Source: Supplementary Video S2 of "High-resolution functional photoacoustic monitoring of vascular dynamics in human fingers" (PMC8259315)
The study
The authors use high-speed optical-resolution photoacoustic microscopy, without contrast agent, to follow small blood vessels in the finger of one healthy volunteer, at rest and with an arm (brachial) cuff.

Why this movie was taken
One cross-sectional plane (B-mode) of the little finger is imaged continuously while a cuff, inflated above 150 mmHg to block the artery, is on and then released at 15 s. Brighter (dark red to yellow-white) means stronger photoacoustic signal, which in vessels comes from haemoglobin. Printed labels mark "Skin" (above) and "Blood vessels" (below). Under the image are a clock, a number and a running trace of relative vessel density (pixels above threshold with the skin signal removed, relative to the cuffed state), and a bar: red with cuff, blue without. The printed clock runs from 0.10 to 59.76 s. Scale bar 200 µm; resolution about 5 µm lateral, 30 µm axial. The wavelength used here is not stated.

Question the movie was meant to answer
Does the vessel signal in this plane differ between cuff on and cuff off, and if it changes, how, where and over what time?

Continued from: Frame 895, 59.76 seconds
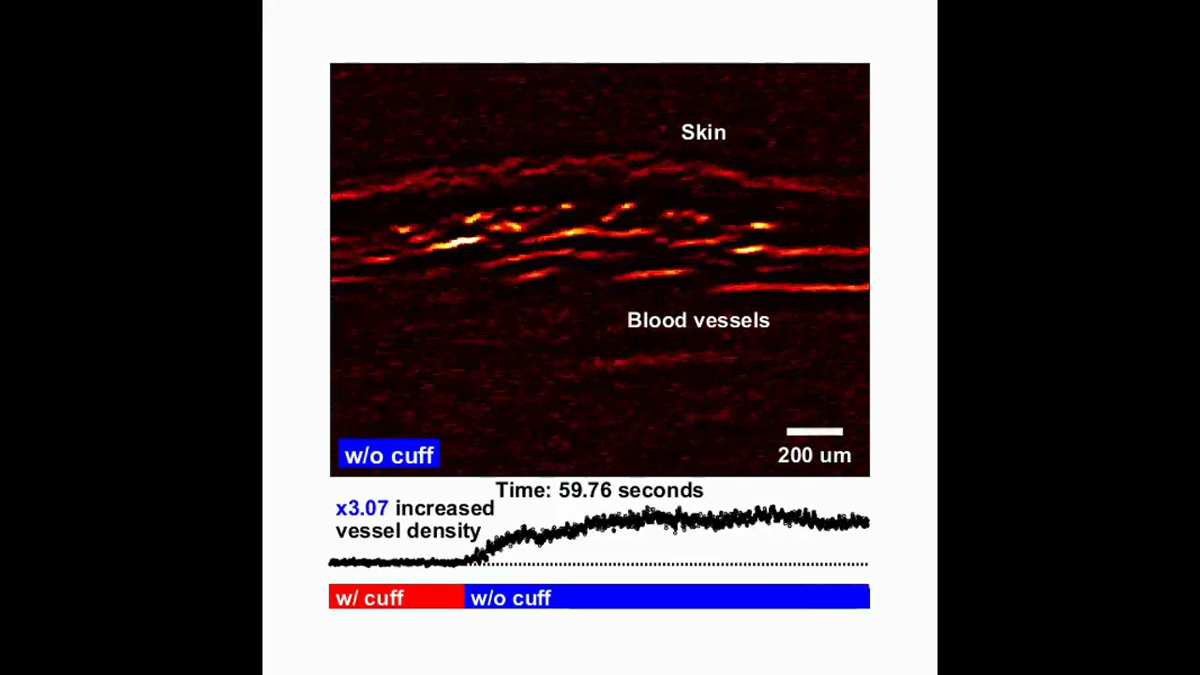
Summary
The finger's small vessels are filled by arterial pressure through arterioles whose tone sets inflow, while venules drain and store blood. Under the cuff, inflow and outflow should both stop. From 0.10 to about 15 s, haemoglobin marked mainly one shallow band, density stayed near x1, and the tissue showed no pulse, so trapped blood neither filled nor drained these vessels measurably.

The finger began to shift just before the release label, and density swung without a clear rise until about 16.5 s. The vessels then filled: density reached x2.18 at 19.72 s, dipped near 23 s, and climbed to about x2.8 by 29-32 s. Blood then marked papillary spots, probably capillary loops, and stacked plexus segments down to about 390 µm below the epidermis. A heartbeat became regular from about 19 s: skin and vessels lifted together about every 0.8 s, later every 0.9 s, by about 15 µm at first and 27-31 µm after 41 s. Density held a plateau, mostly x2.6-3.3. Its fall around 53-55 s accompanied a change of cut; in the same vessel arrangement, density at 54-60 s was about that at 40-47 s.

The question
Mostly answered. Vessel signal differs clearly: a steady, mostly single band near x1 without pulse under the cuff (0.10 s) becomes many segments at roughly three times that density, in a pulsing finger, without it (32.40, 47.22 and 59.76 s). The increase starts within a few seconds, builds over about 15-20 s and lasts to the end. It appears in papillary spots and the plexus beneath, notably on the formerly weak side, while the epidermis does not brighten. The returning pulse shows that arterial inflow resumed, independently of density; other work likewise found that vessel pulsation in the finger stops under a brachial cuff (PMC9133750). Similar poses at 17.04 and 19.18 s, and at 17.6 and 26-27 s, support real filling. However, the plane never returns to the cuffed cut, so the exact gain is uncertain. Volume cannot be separated from oxygenation, and overshoot cannot be told from recovery, because there is no pre-cuff baseline; the paper's companion movie appears to be the stretch from 24 to 38 s of this same recording.

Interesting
1. The pulse in the finger roughly doubles between about 36 and 42 s, after density has already reached its plateau. Digital arteries may be relaxing and stretching more per beat while the small vessels are already full, or the finger's contact may have changed. Confidence in the growth is high, in the cause low. Repeated releases with contact force, finger pressure and photoplethysmography recorded together would decide.

2. The vessel pattern alternates between a few arrangements, one with bright papillary spots (about 40-47 and 54-60 s) and one with a bright flat plexus (about 35-39 and 48-53 s), and density follows. Sideways movement of the plane is the likely cause, since whole patterns return and one came and went within half a second near 28 s. It could also make filling look two-staged. Confidence is moderate. Volumetric or motion-tracked imaging would test it.

3. Deeper plexus segments appear only after release, though shallow vessels kept blood under the cuff. Deeper vessels may empty or collapse more during occlusion, or may simply have lain out of plane. Confidence is low. Three-dimensional scans before, during and after the cuff, at two wavelengths, could separate emptying, alignment and oxygenation.

